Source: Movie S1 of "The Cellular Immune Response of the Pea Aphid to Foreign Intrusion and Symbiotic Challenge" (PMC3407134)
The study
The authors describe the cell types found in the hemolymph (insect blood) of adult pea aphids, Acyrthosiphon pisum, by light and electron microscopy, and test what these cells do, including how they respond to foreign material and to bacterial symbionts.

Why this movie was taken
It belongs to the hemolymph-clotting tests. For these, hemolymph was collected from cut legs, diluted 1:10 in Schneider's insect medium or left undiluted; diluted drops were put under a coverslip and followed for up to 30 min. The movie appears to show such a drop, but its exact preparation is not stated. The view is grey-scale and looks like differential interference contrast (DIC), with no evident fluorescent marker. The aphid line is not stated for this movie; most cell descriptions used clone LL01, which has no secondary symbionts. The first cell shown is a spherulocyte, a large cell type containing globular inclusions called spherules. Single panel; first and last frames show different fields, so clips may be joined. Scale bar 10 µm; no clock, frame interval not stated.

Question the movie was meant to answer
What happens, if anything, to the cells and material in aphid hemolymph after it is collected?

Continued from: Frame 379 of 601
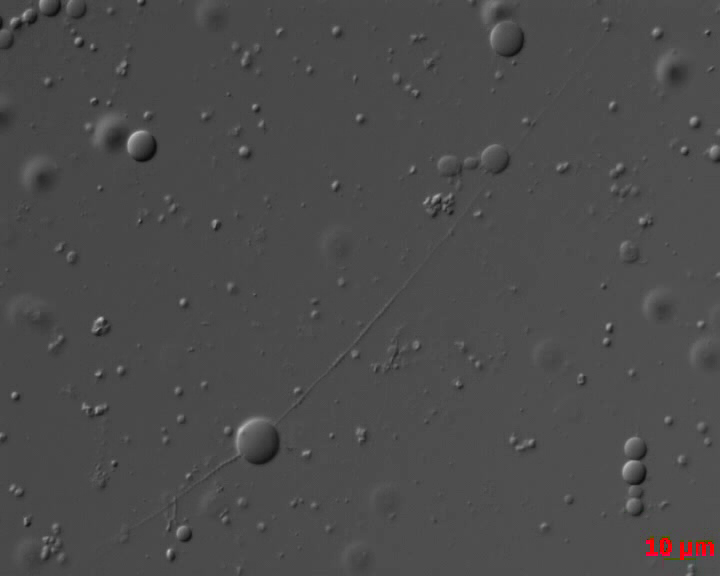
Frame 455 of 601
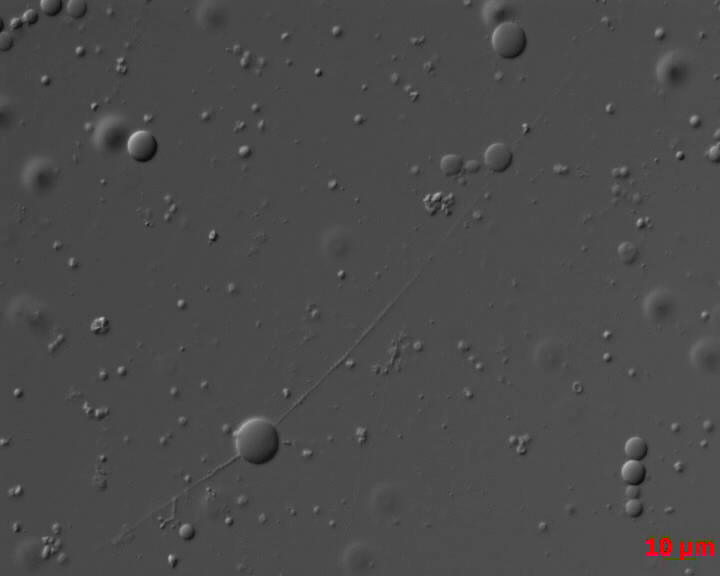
This hemolymph stays liquid around a thread that persists but neither grows nor collects material. Separate granules wander about 2–3 µm in different directions, some changing focus, which fits Brownian motion. Two neighbours in the open fluid drift from roughly 3 to 5 µm apart, so they were not bound to each other.

Contact does not mean capture here: one granule near the strand moves away from it, another shifts along it, and a third ends up against the large sphere. The strand remains nearly straight but flexes sideways by about 1 µm, so it is tethered and pliable, and "taut" was too strong. The V-shaped clump refolds into a compact Y without losing members, as granules joined by flexible, sticky links would; it is held together but not rigidly fixed. The thread's far part is fainter, possibly from defocus, so its breakage cannot be claimed. The spheres stay round and none bursts or fuses. This supports local cohesion, through coagulum, secretion or membrane remnants, without a spreading clot.

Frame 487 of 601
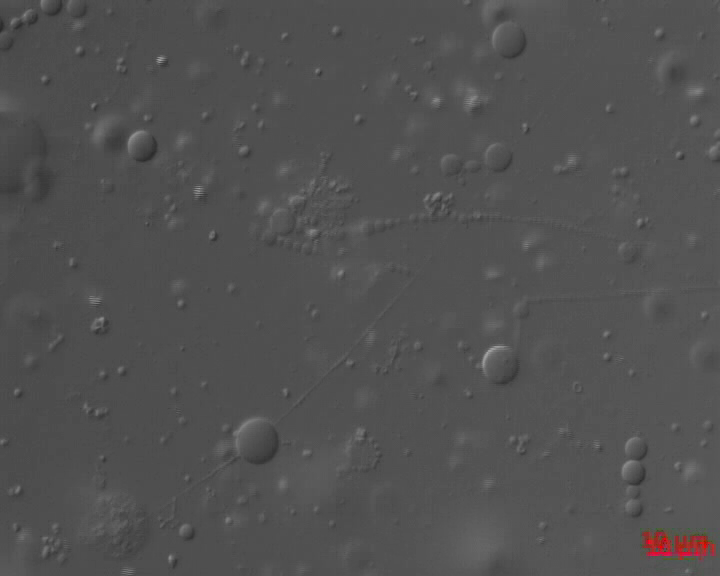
The old thread stays flexible and tethered, bending slightly, until its clip dissolves. The apparent loss of its fainter half comes from that fade and is not evidence that it snapped.

In the incoming hemolymph, material again lies along threads. A granular mass roughly 18 µm wide, with a sphere at one side, is probably a degranulated or ruptured hemocyte, or a trapped cluster; no release is seen. From it a chain of regularly spaced beads runs for about 55–60 µm, becoming finer with distance. Such spacing could arise if a drawn-out membrane tube or viscous secretion pearled under surface tension, as threads of both kinds can; granules lined up on a sticky strand would look similar. A smooth thread seems to bend sharply at a small body between a large sphere and its far end, suggesting pull from two sides.

Many particles are blurred and comb-edged, and the sphere shifts about 1 µm, so the fluid around these threads is still mobile.

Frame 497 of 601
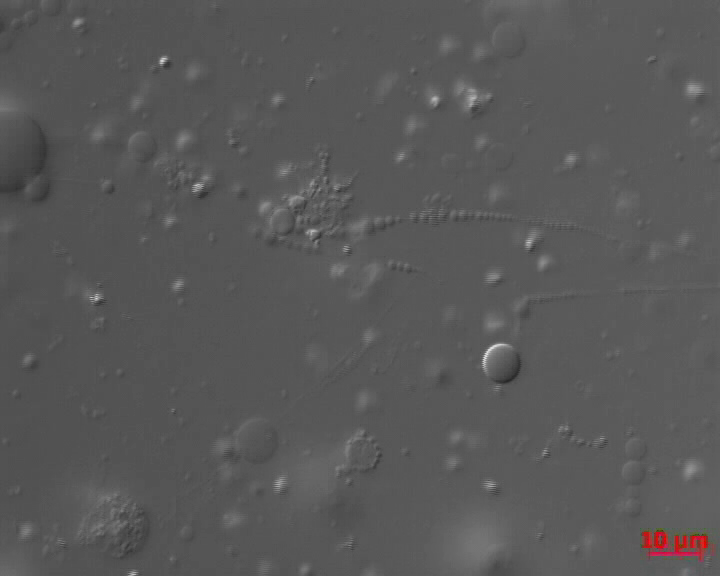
The hemolymph shows no new response while the old clip fades, but its threads are now easier to interpret. The long chain begins at the granular mass with a bead about 3 µm wide and shrinks over the next few; past a narrow neck it continues as beads of about 2 µm that become finer and end in a faint tail. The bent thread above the sphere is finely beaded too, so "smooth" was wrong, and a short row of about four beads below the mass tapers the same way. Repeated grading from coarse to fine makes a drawn-out membrane tube or viscous secretion that pearled somewhat likelier than granules stuck at random; no bead is seen forming or merging.

A second granular mass, about 13 µm across, and a smooth body of about 7 µm ringed by granules are probably degranulated or broken hemocytes, or trapped clusters. A faint thread links a large sphere's smaller companion to a granule. These structures hold position while loose particles shift only slightly, consistent with local tethering; the interval is too short to test for clot growth.

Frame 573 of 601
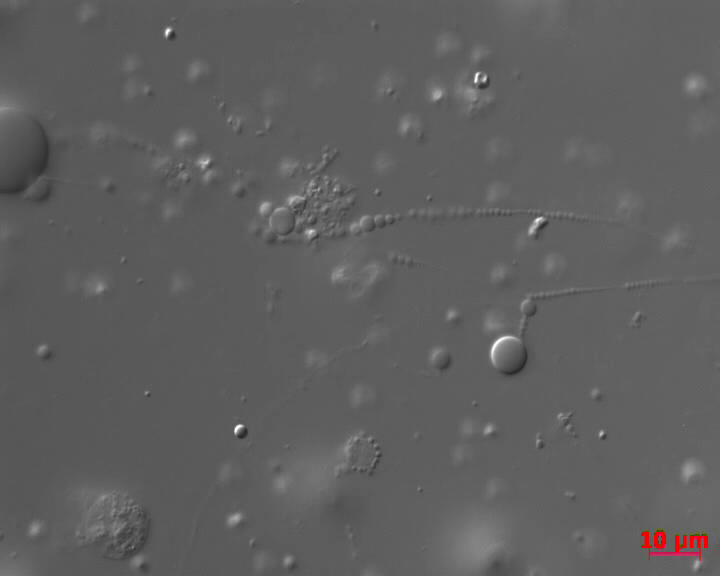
This hemolymph stays liquid around threads that persist, flex and remain attached, with no clot spreading from them. The long chain keeps its beads in order, four before the neck and about six large ones after it, and none merges or forms, so any pearling was probably finished before filming. The large sphere moves roughly 2 µm and the small body at the thread's bend follows by about 1 µm, so the gap between them narrows by less than 1 µm. Their link, now visibly beaded, therefore pulls them along together and is only slightly pliable over this distance; fluid pushing the sphere or mild elastic recoil could explain the shift.

Free particles mostly drift the same way, one by about 5 µm, which suggests slow flow added to Brownian motion. One ends up beside the chain, but adhesion is not shown. Another beaded row, between the largest sphere and a granule cluster, comes and goes with focus, as does the short row below the mass, so neither is growing or dissolving. The granular masses and the granule-ringed body stay put and visibly shed nothing, so their origin remains unseen.

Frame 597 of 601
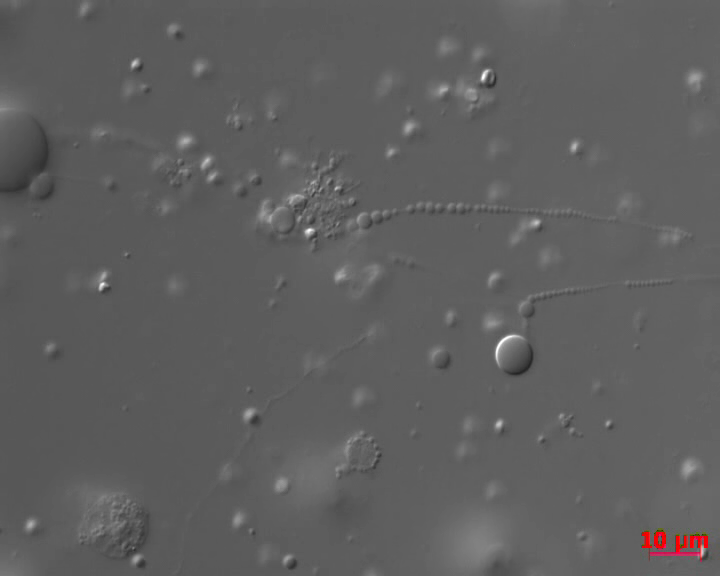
This hemolymph ends as it has been, liquid and without a spreading clot; the extra detail along its threads comes mostly from small shifts through focus. The long chain's tail now resolves to a granule about 65 µm from the first large bead, slightly beyond my earlier estimate, and it is not growing. With the whole chain in focus, its uneven grading is plain: beads shrink over the first few, enlarge again past the narrow neck, then taper. The bent thread does something similar, with tapering beads, a bare stretch, then beads again. A drawn-out tube or viscous thread that pearled in segments could leave this pattern, though trapped granules remain possible.

A finer thread, faint before, can be followed for roughly 60 µm. Its wavy course suggests slack, not tension. A small sphere, still drifting with the slow flow, moves gradually by about 4 µm and comes to lie against it; attachment is unproven. The large sphere shifts about 1 µm, while the granular masses stay put and visibly shed nothing. Across these clips, extracted hemolymph shows local tethering, with no release or general gelling caught in progress.

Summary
Insect hemolymph can seal wounds when hemocytes release stored material and plasma proteins form fibres. This movie shows six successive fields of collected hemolymph, so it is not one continuous time course. Each closing dissolve repeats slightly earlier views, so changes at those joins are not responses.

At frames 1–57, a spherulocyte packed with spherules holds its contents, with two similar spheres already free beside it and specks wandering in the fluid. At frames 81–157, a spindle body and a granular hemocyte lie along one line near a beaded strand, while small particles wander. At frames 187–257, threads and granule clusters stay moored in flowing fluid as a tapered body lets go at its point and rounds up downstream. At frames 291–345, a beaded thread holds while another tapered body reshapes and free particles drift past. At frames 379–455, a thread perhaps 200 µm long persists and flexes. At frames 497–597, chains of graded beads stay attached to a granular mass and, through a small body, to a large sphere.

Local tethering recurs in liquid hemolymph. The threads could be coagulum, secretion or membrane.

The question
The movie answers partly. Collected hemolymph contains intact cells, free spherule-like spheres, granule clusters and long, flexible threads that hold some material in place (frames 81, 187–257, 379–455, 497–597). It does not set into a general gel: free particles wander in frames 1–49, 85–153 and 379–471, and drift with slow flow in 189–257, 293–345 and 505–601. This fits weak, local coagulation, but also cell breakage with drawn-out remnants or sticky nets such as cricket granulocytes make (PMC6889498). No spherulocyte releases a spherule (frames 1–57), and no thread is seen forming, growing or clearly capturing particles. Joined fields, unknown preparation and timing, and no control or marker leave the source, trigger and sealing role of the threads open.

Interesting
1. Bead chains run from coarse to fine, with a second enlargement past a narrow neck, and a neighbouring thread shows beads, a bare stretch, then beads again (frames 497–597). The bead order stays the same throughout. A membrane tube or viscous secretion may have pearled under surface tension before filming. I am fairly confident in the pattern, but not in its material. Membrane dye, actin and lectin labels, and electron microscopy could identify it; filming from bleeding onward could catch beading.

2. Threads often end at smooth spheres resembling spherules (frames 187–257, 379, 597), so spherulocytes may supply sticky material. Confidence is low to moderate, because the spheres' origin is unseen. Labelled spherulocytes, or isolated spherules mixed with cell-free plasma, would test this; added bacteria or beads would test trapping.

3. Tapered bodies change shape while partly moored (frames 187–257, 291–345), one of them retracting its point in the direction of flow. This suggests hemocytes changing grip or soft droplets pulled by the fluid. Confidence in the deformation is high, but in cell identity low. Nuclear and membrane dyes, actin inhibition and controlled flow would separate these.

